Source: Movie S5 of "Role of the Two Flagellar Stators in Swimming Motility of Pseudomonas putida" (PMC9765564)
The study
The soil bacterium P. putida has a bundle of flagella at one cell pole, driven by two kinds of stator, MotAB and MotCD. The authors delete one or both and compare how cells swim in liquids of different viscosity and in semisolid agar, a porous, fluid-filled meshwork.

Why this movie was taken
It belongs to long recordings of cultures inside swimming agar, made to follow individual cells that stop in the meshwork. This one shows the wild type (KT2440 FliC S267C, both stators present), for comparison with stator mutants. It appears to be phase contrast, with cells dark on a grey, uneven background; there is no fluorescent marker. Single small panel, 76 by 82 pixels, no printed clock or scale bar. The caption gives one frame every 50 s (321 frames, about 4.5 h if so), but the methods give 3 frames per minute for such recordings, so the interval is not certain. The agar concentration (0.25% or 0.3%) is not stated for this movie.

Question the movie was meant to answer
What happens over time to a wild-type cell that has stopped in the agar, and to any cells that arise from it?

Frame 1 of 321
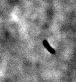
A single *P. putida* rod lies alone in the agar meshwork, and the recording will follow a wild-type cell that stops here and any daughters it has. A tuft of flagella at one pole drives the cell; they are too thin to see here, so this frame does not reveal which pole carries them. Each motor turns because stator units anchored in the cell wall pass ions, probably protons, and push on the rotor. This wild type can draw on both MotAB and MotCD. From other work, *P. putida* swims by pushing, pulling or wrapping the bundle around its body (PMC5711944), and in agar it alternates straight runs with stops in the gel that it often ends by reversing (PMC12205082). A stopped cell can still feed, grow and divide.

The rod is gently curved, with no clear constriction at midcell, so division is not yet evident. The bend may be the cell's own shape or a fit to the surrounding gel, and one frame cannot separate these. Nor can it show whether this cell is stopped or was caught in mid-swim. The open questions are where it stops, whether it grows, and whether its offspring remain beside it or swim away.

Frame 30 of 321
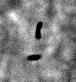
The rod that has stopped is the upright one, in place by frame 2 and holding almost the same position through frame 30. The cell of frame 1 lay elsewhere but was the same length to within about 5%, so it probably swam here and lodged within that single interval; a *P. putida* swimmer can cross this distance in about a second. A replacement by a similar cell cannot be excluded. From other work, stops in 0.25 to 0.3% agar average only 2 to 4 s, with a long tail (PMC12205082); this one has already lasted about 9 to 23 minutes.

The lodged cell keeps its place with only slight changes in tilt, probably because gel strands confine its body or flagella. Its motors may still be turning. It has barely lengthened, about 2%, but a slight bend near midcell is now clearer; this could be early constriction or pressure from the gel.

A rod enters near the lower edge at frame 29 and one lies crosswise below the lodged cell at frame 30. This is probably a visitor swimming through rather than a daughter, because the lodged cell has not shortened. Its blurred end suggests motion or tilt out of focus.

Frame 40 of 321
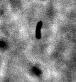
The lodged cell stays trapped while other wild-type cells keep moving through the pores around it, so this stretch of agar is still passable and the stop is local to that cell. The crosswise rod has apparently tipped steeply in place at frame 31 and is gone by frame 32, which supports reading it as a visitor. The pale-centred cells in frames 32 and 33 are probably swimmers above or below the focal plane, but the sampling cannot show whether any two sightings are the same cell.

A second cell has now probably stopped: a blurred, tilted body arrives near the lower edge at frame 35 and holds almost the same place and angle from frame 36 to 40, lodged slightly out of focus. Another cell appears at the side in frame 40.

The lodged cell's midcell notch softens into a smooth curve by frame 40. That weakens the case for constriction and favours bending or a small roll against the gel. Any lengthening is too slight to call growth, unsurprising over roughly 3 to 8 minutes.

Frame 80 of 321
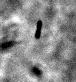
The lodged cell is still trapped but may be starting to divide: by frame 80 its body has straightened and narrows on both flanks near midcell, where earlier the notch was mostly on one side. A two-sided waist suits early constriction better than bending, so my last note may have dismissed division too soon. If so, an FtsZ ring is probably directing inward growth of the wall there, but two separate cells are not yet visible. The cell has lengthened only a few percent since it stopped, and about 1% over these 13 to 33 minutes, consistent with slow growth or the shorter frame interval.

The tilted neighbour below has kept its place, which confirms a second stop. The cell at the side came further in by frame 42 and has stayed, shifting and turning slightly, so it is probably loosely held rather than passing through. The faint loop beside it from about frame 65 is probably another cell out of focus; its origin is unclear. Even wild-type cells with both stators, then, can remain stopped for many minutes.

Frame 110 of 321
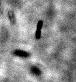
The lodged cell is now most probably dividing, because it narrows at midcell while it keeps elongating. Its waist becomes gradually, not abruptly, more distinct on both flanks, reaching about 0.7 of the body width by frame 110, and the two halves meet at a slight angle. In Gram-negative rods, the FtsZ-guided machinery builds septal wall inward while the outer membrane is drawn in behind it. The halves still touch, and this view cannot show whether their cytoplasms are already separate. The body has lengthened by about 3% over these 10 to 25 minutes, a small but steady gain, so trapping has blocked neither growth nor constriction.

The side cell left its position by frame 81, supporting loose holding; a diffuse shadow there on and off until about frame 107 could be that cell out of focus or its faint neighbour. A compact cell comes close to the pair's upper half at frame 108, followed by a tilted one nearby at frame 109, and by frame 110 a crosswise rod has arrived, along with a pale-centred cell out of focus. These are probably swimmers, since the lodged pair is intact. The tilted lower neighbour remains stopped.

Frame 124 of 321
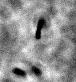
The trapped cell is still finishing division in place, while motile cells now come right up to it. A sharp, short rod lies alongside its upper half at frame 111 and has left by 112, without moving the pair. The waist persists throughout and is clearest around frame 122, but the halves stay joined with little added length over these 5 to 12 minutes. By frame 124 the upper half looks broader, with a diffuse shadow on one flank, while the lower half has not moved. Either that daughter is starting to swing about the junction, perhaps pushed by its own flagella, or another swimmer overlaps it; one frame cannot decide, so this is not yet separation.

Below the pair, a pocket of agar leaves room to move and turn in three dimensions. A rod there appears at changing angles, seen as a small pale-centred ring at frame 112, probably nearly end-on, and beside the tilted neighbour by frame 124. One motile cell may be roaming the pocket, but others pass at the same time: at frame 118 two pale-centred cells are in view at once, one beyond the upper half. Some pale-centred cells I called out of focus may therefore have been steeply tilted. The tilted neighbour remains stopped.

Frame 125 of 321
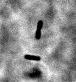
The trapped cell is still one joined, constricting pair. The extra breadth and diffuse shadow on its upper half have gone within one interval (20 to 50 s), leaving a slim half in line with its sister and the waist visible on both flanks. A swimmer briefly overlapping that half explains this best; a short swing that sprang back is possible, but my suggestion that the daughter was beginning to pivot is now weaker. Division continues, and separation is still not visible.

The pocket below remains open to motile cells. The rod beside the tilted neighbour has left its place, and a sharply focused, crosswise rod lies between the neighbour and the pair. It could be the same cell after a short run or another arrival; swimming is too fast for this sampling to tell. The neighbour's site now holds a broader, blurred body, probably the neighbour overlapped by another cell, though a tilt of the neighbour itself could contribute. Its continued stop is therefore likely but less certain here.

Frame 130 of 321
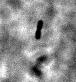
The agar below the trapped pair is a shared passage used by several swimmers. At frame 128 two sharply focused, crosswise rods lie there at once, above the tilted neighbour, so a single roaming cell can no longer explain all the traffic. Each is about as long as the rod at frame 125, so they are not short newborn halves. Both have left their places by frame 129, and a blurred body sits beside the neighbour at frame 130. A compact cell to one side at frame 128, followed by a ring in the same place, is probably another swimmer tilted steeply or changing depth.

The neighbour's elongated outline keeps roughly its old place and angle through these arrivals and departures. This restores confidence in its stop and makes overlap the likelier cause of its breadth at frame 125.

The trapped pair remains joined, with no clear progress in constriction or length over about 2 to 4 minutes. Free and trapped wild-type cells thus coexist within a few body lengths, so local gel confinement probably matters more than any general loss of motility.

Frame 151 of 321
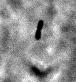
A motile cell is now probably confined to the agar pocket below the trapped pair, able to turn but not easily leave. A rod lies above the tilted neighbour at nearly the same place and angle at frames 133, 137 and 147. Between those sightings it is missing or merged with the neighbour's blurred outline, and by frame 151 a blurred body meets the neighbour's opposite end in a V. One loosely held cell repeatedly reorienting against the same gel walls explains this recurrence better than unrelated visitors, so I probably overstated through-traffic in this pocket; a favoured route for successive swimmers remains possible. Other cells still pass: a rod beyond the upper half at frame 133 is gone by 137.

The trapped pair keeps its waist and, over about 7 to 18 minutes, has lengthened by at most a few percent. Septation may be slow, or already finished internally with the gel holding the sisters together; this view cannot distinguish these. The neighbour stays stopped.

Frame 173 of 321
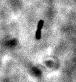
The motile cell in the pocket below the trapped pair has probably settled, tilted so steeply that its rod is seen almost end-on. The V at frame 151 gives way at frame 152 to a compact, ringed core a little farther along the pocket. The core is out of sight at frame 153, then from frame 154 one sits closer above the neighbour and barely moves through frame 169, about 5 to 13 minutes. By frame 173 the core is longer and the rings lopsided, so the cell is probably tipping or changing depth rather than being fixed. This supports a loosely confined cell that switches between turning and pausing, although a new arrival lodging there would look similar. The tilted neighbour stays stopped.

A blurred cell has entered to one side by frame 173, possibly foreshadowed by a faint shadow at frame 169, so the agar there remains passable.

The trapped pair keeps its waist, joined and with no added length over this interval. Its growth is evidently slow, perhaps limited by nutrients or oxygen, and completed septation hidden by contact remains possible.

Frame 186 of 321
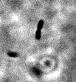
The cell in the pocket below the trapped pair now behaves like another stopped cell, held steeply tilted or well away from focus. Its compact core stays beside the tilted neighbour from frame 174 to 186, and its rings, lopsided at frame 173, are already more even at frame 174. The tipping at frame 173 was therefore brief: the cell probably rocks slightly while gel holds most of its body. Counting from frame 154, it has been there about 11 to 27 minutes.

Swimmers still use the agar to one side. The blurred cell there shifted outward by frame 175 and had left by frame 177; a sharply focused rod appears lower down only at frame 186, and could be the same cell returning or another.

The trapped sisters remain joined. They gain about 2% in length over these 4 to 11 minutes and their waist looks slightly cleaner at frame 186, compatible with slow growth and slow constriction, but separation is not visible. The tilted neighbour stays stopped.

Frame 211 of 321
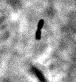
The cell held almost end-on in the pocket below the trapped pair is released or reoriented abruptly after a long pause. Its ringed core persists through frame 210, about 19 to 47 minutes since frame 154, and is gone from that spot at frame 211, within one interval. A stop in agar can therefore be long yet reversible, probably when rotation of the flagellar bundle, or a switch in its direction, frees a cell from the gel; in other work *P. putida* often leaves agar traps by reversing (PMC12205082).

In that same step, the tilted neighbour's blurred outline becomes a longer, sharper rod reaching beyond the view, its upper end still blurred and in place. Either the neighbour tipped toward the focal plane, perhaps jostled by the departing cell, or that cell now lies along it.

Motile cells still use the agar to one side, appearing at changing angles and depths; two bodies at frame 203 mean at least two visitors. The trapped sisters remain joined, but they have gained about 3% in length over these 8 to 21 minutes, and some 16% since the stop began. Their waist has narrowed slowly to about 0.6 of the body width, so division is advancing rather than stalled.

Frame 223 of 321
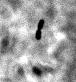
The cell that sat almost end-on beside the tilted neighbour shifts between a few postures and then leaves the pocket. A blurred body meets the neighbour's lower end in a V at frames 212 and 214, and between them, at frame 213, a ringed core lies where one appeared at frame 152; by 215 it is gone. The return of the same V and the same ringed spot suggests one loosely held cell using fixed openings in the gel, although successive visitors guided by the same walls would look alike. The neighbour's own outline is short and blurred again at frame 213, so the long, sharp rod at frame 211 was more likely another cell lying along it, perhaps this one, than the neighbour tipping into focus.

The pocket then looks unoccupied through frame 221, while the neighbour stays stopped. Motile cells soon return: a sharp rod lies off to one side at frame 221, a dark body stands beside the neighbour at 222, and a pale-centred body meets it at 223, with diffuse bodies nearby, probably swimmers at other depths.

The trapped sisters remain joined, with about 1% added length over these 4 to 10 minutes. Their waist is distinct on both flanks but does not measurably narrow in so short a time. Trapping, not lost motility in the population, still best explains their stop.

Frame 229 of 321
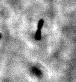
Motile wild-type cells now reach the trapped pair itself, and one has probably paused against its lower half. Two rods lie beyond and beside the pair at frame 225. At frame 226 a slightly blurred rod leans against the upper half while another lies across from it, and by frame 227 both have left those places. From frame 227 to 229 a diffuse shadow stays on the lower half's outer flank, giving that half a wedge-like outline. Unlike the shadow at frame 124, it persists for 40 to 100 s, so a cell lodged above or below focus is likelier than one swimming past. The lower half beginning to tip or roll cannot be excluded.

The sisters keep their waist, alignment and length, so such contacts have not freed or separated them. The swimmers are only slightly longer than one half, which fits a pair close to division size. The pale-centred visitor has left the tilted neighbour by frame 224, and the neighbour remains stopped.

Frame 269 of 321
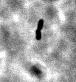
The trapped sisters are probably moving from constriction to separation, with both now turning slightly at the junction. Their waist is narrow and nearly symmetrical through about frame 262 and at its narrowest, about half the body width, around frames 245 to 257. From frame 263 the two halves swing by several degrees each, and by frame 269 the facing ends look rounder and slightly offset, with the notches on the two flanks at different heights. This fits new poles being shaped as septal wall is split, allowing the halves to slip a little past each other. A bend or roll of a still-joined pair could look similar, and they remain in contact. Their combined length no longer increases over about 13 to 33 minutes, so elongation has levelled off while the waist deepened.

The shadow beside the lower sister is gone by frame 231, supporting a temporary visitor. Motile cells still pass, one ringed and out of focus beyond the upper sister at frame 249, another in the agar beside the tilted neighbour at frame 262. The neighbour itself stays stopped.

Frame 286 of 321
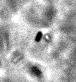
The trapped cell has now completed division, and the two sisters part. Through frame 278 they bend at the waist like a hinge; at frame 279 the lower one swings about 20 degrees the other way, and at 280 the upper one tilts more steeply. By frame 281 clear agar separates them, with the upper sister lying crosswise. After a very long constriction, this final break takes only about 1 to 2.5 minutes, as expected once the last shared envelope is cut. This supports my reading of the offset ends at frame 269 as late separation.

The upper sister stays close by, changing angle, through frame 283 and has left that place by 284. The lower one keeps the site but slides up and back by almost half its length by frame 286, so halving has loosened its hold. The pale-centred body that appears beside it at frame 284, ringed by 286, could be the upper sister tilted out of focus, or a visitor. The departing sister may be turning its own flagella, but release from the gel could also have freed it. One daughter inherits the flagellated pole. The other needs flagella at the opposite pole; in *P. putida* a factor for their assembly is often at both poles before division or reaches the new one just after it (PMC11620751). Which sister is which cannot be seen here. The tilted neighbour remains stopped.

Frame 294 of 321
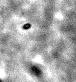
The second sister has now also left the site where its mother was trapped for roughly 1.5 to 4 hours, so the wild-type stop ends with division and dispersal, not a growing cluster. It keeps sliding a little but stays at the site through frame 288, is met by another cell at its lower end by frame 289, and can no longer be identified with confidence at frame 290, when a rod and a pale-centred cell lie end to end. By frame 294 the site is empty. Halved length probably lets a daughter turn and slip through pores that held the pair, with its own flagella supplying thrust; a push from the arriving cell may also have helped.

A short cell holds a new position nearby from frame 291 to 294, changing tilt, so it is probably loosely caught. It lies less than one body length from the rod of frame 290 and may be that cell; it could be either sister or a visitor. Three bodies besides the tilted neighbour at frame 291 mean at least one is not a daughter. The undivided-looking neighbour remains stopped.

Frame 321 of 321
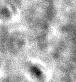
The wild-type stop has ended in dispersal: through frame 321, about 9 to 22 minutes on, no cluster has formed where the mother divided, and no daughter can be identified with confidence. The cell caught nearby holds its place, strongly tilted, through frame 297. From 298 to 302 a cell of similar size lies somewhere new in every frame, and by 303 it is gone, so that stop lasted only a few minutes and probably ended with the cell swimming off. Seen flat, this cell is about as long as the newborn sisters, so it could be one of them, but equally short visitors were present before the division.

The old site is not wholly deserted: a diffuse shadow lies there or just below from frame 303 to about 311, some 3 to 7 minutes, probably a cell paused well out of focus. Motile cells still arrive: one at the side at frame 312 has left that place by 313, while a blurred body beyond the old site holds from 313 to 321, perhaps a new stop.

The tilted neighbour has stayed since frame 36, roughly 1.6 to 4 hours, without visible division, though its tilt and blur could hide growth. Stopping thus has different outcomes even with both stators, probably set by local gel confinement and each cell's state; comparison with the mutants must show what the stators contribute.

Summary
*P. putida* crosses semisolid agar by flagellar runs through fluid-filled pores, interrupted by stops where the gel probably holds the body or flagella. Times assume 20 to 50 s per frame. One wild-type cell was lodged by frame 2, probably the swimmer seen elsewhere at frame 1. It grew slowly but steadily, about 17% by frame 225 (1.2 to 3.1 h), then levelled off. Its midcell waist was distinct by frame 110 (36 to 91 min) and narrowed gradually to about half the body width by frame 250. The sisters stayed joined until clear agar parted them at frame 281 (1.6 to 3.9 h). Neither could be identified at their birthplace from frame 290, and no cluster formed by frame 321 (1.8 to 4.4 h).

When it stopped, this cell was already some 1.7 times as long as each daughter would be, so it was probably caught late in its cell cycle. Swimmers kept passing nearby, while a tilted neighbour stayed lodged from frame 36 to the end. Trapping was evidently local. Flagella and stators are not visible.

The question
The movie answers it partly. A stopped wild-type cell stays in place, grows and constricts, divides (frames 279 to 281), and its daughters leave the site instead of building a microcolony: the upper has left its place by frame 284, and the lower, which first slides to and fro, cannot be identified from frame 290. The division and the lack of a cluster are clear. The daughters' later paths are not, because swimmers cross the view between frames and visitors resemble them. Active swimming is the likeliest means of leaving, but passive release is possible. This is one lineage, and the neighbour neither left nor visibly divided. In the companion recording of a ΔmotCD cell (Movie S6), the trapped cell almost doubled in length in about an hour and its descendants stayed as a tangled cluster to the end, about 4.7 h. One cell of each kind fits a role for MotCD in freeing daughters but cannot prove it.

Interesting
First, the waist took about 1 to 2.4 h (frames 110 to 281) to go from distinct to parted, and the last break 1 to 2.5 min. Because the waist kept narrowing, septation was probably slow rather than finished early and hidden by the gel, at least until about frame 257. The slow elongation points to poor nutrition or oxygen, a guess. Membrane and fluorescent D-amino acid dyes, with cytoplasmic photobleaching, could show when the compartments separate.

Second, both daughters left within minutes of parting, after their mother's long stop. Halved length may ease escape, or a new flagellated pole may become active. The timing is moderately certain, the explanation a guess. Labelling FliC S267C with a maleimide dye, and comparing non-flagellated and stator mutants, would test it.

Third, stops differ greatly within a few body lengths: a nearly end-on cell stayed 19 to 47 min (frames 154 to 210) before it was gone from that position, while the neighbour never left. In other work, wild-type stops in 0.25 to 0.3% agar average 2 to 4 s, with a power-law tail (PMC12205082), so these are rare, extreme traps. The contrast is fairly certain, though identities are less so. Faster three-dimensional tracking with fluorescent beads mapping the pores could separate gel geometry from motor state.

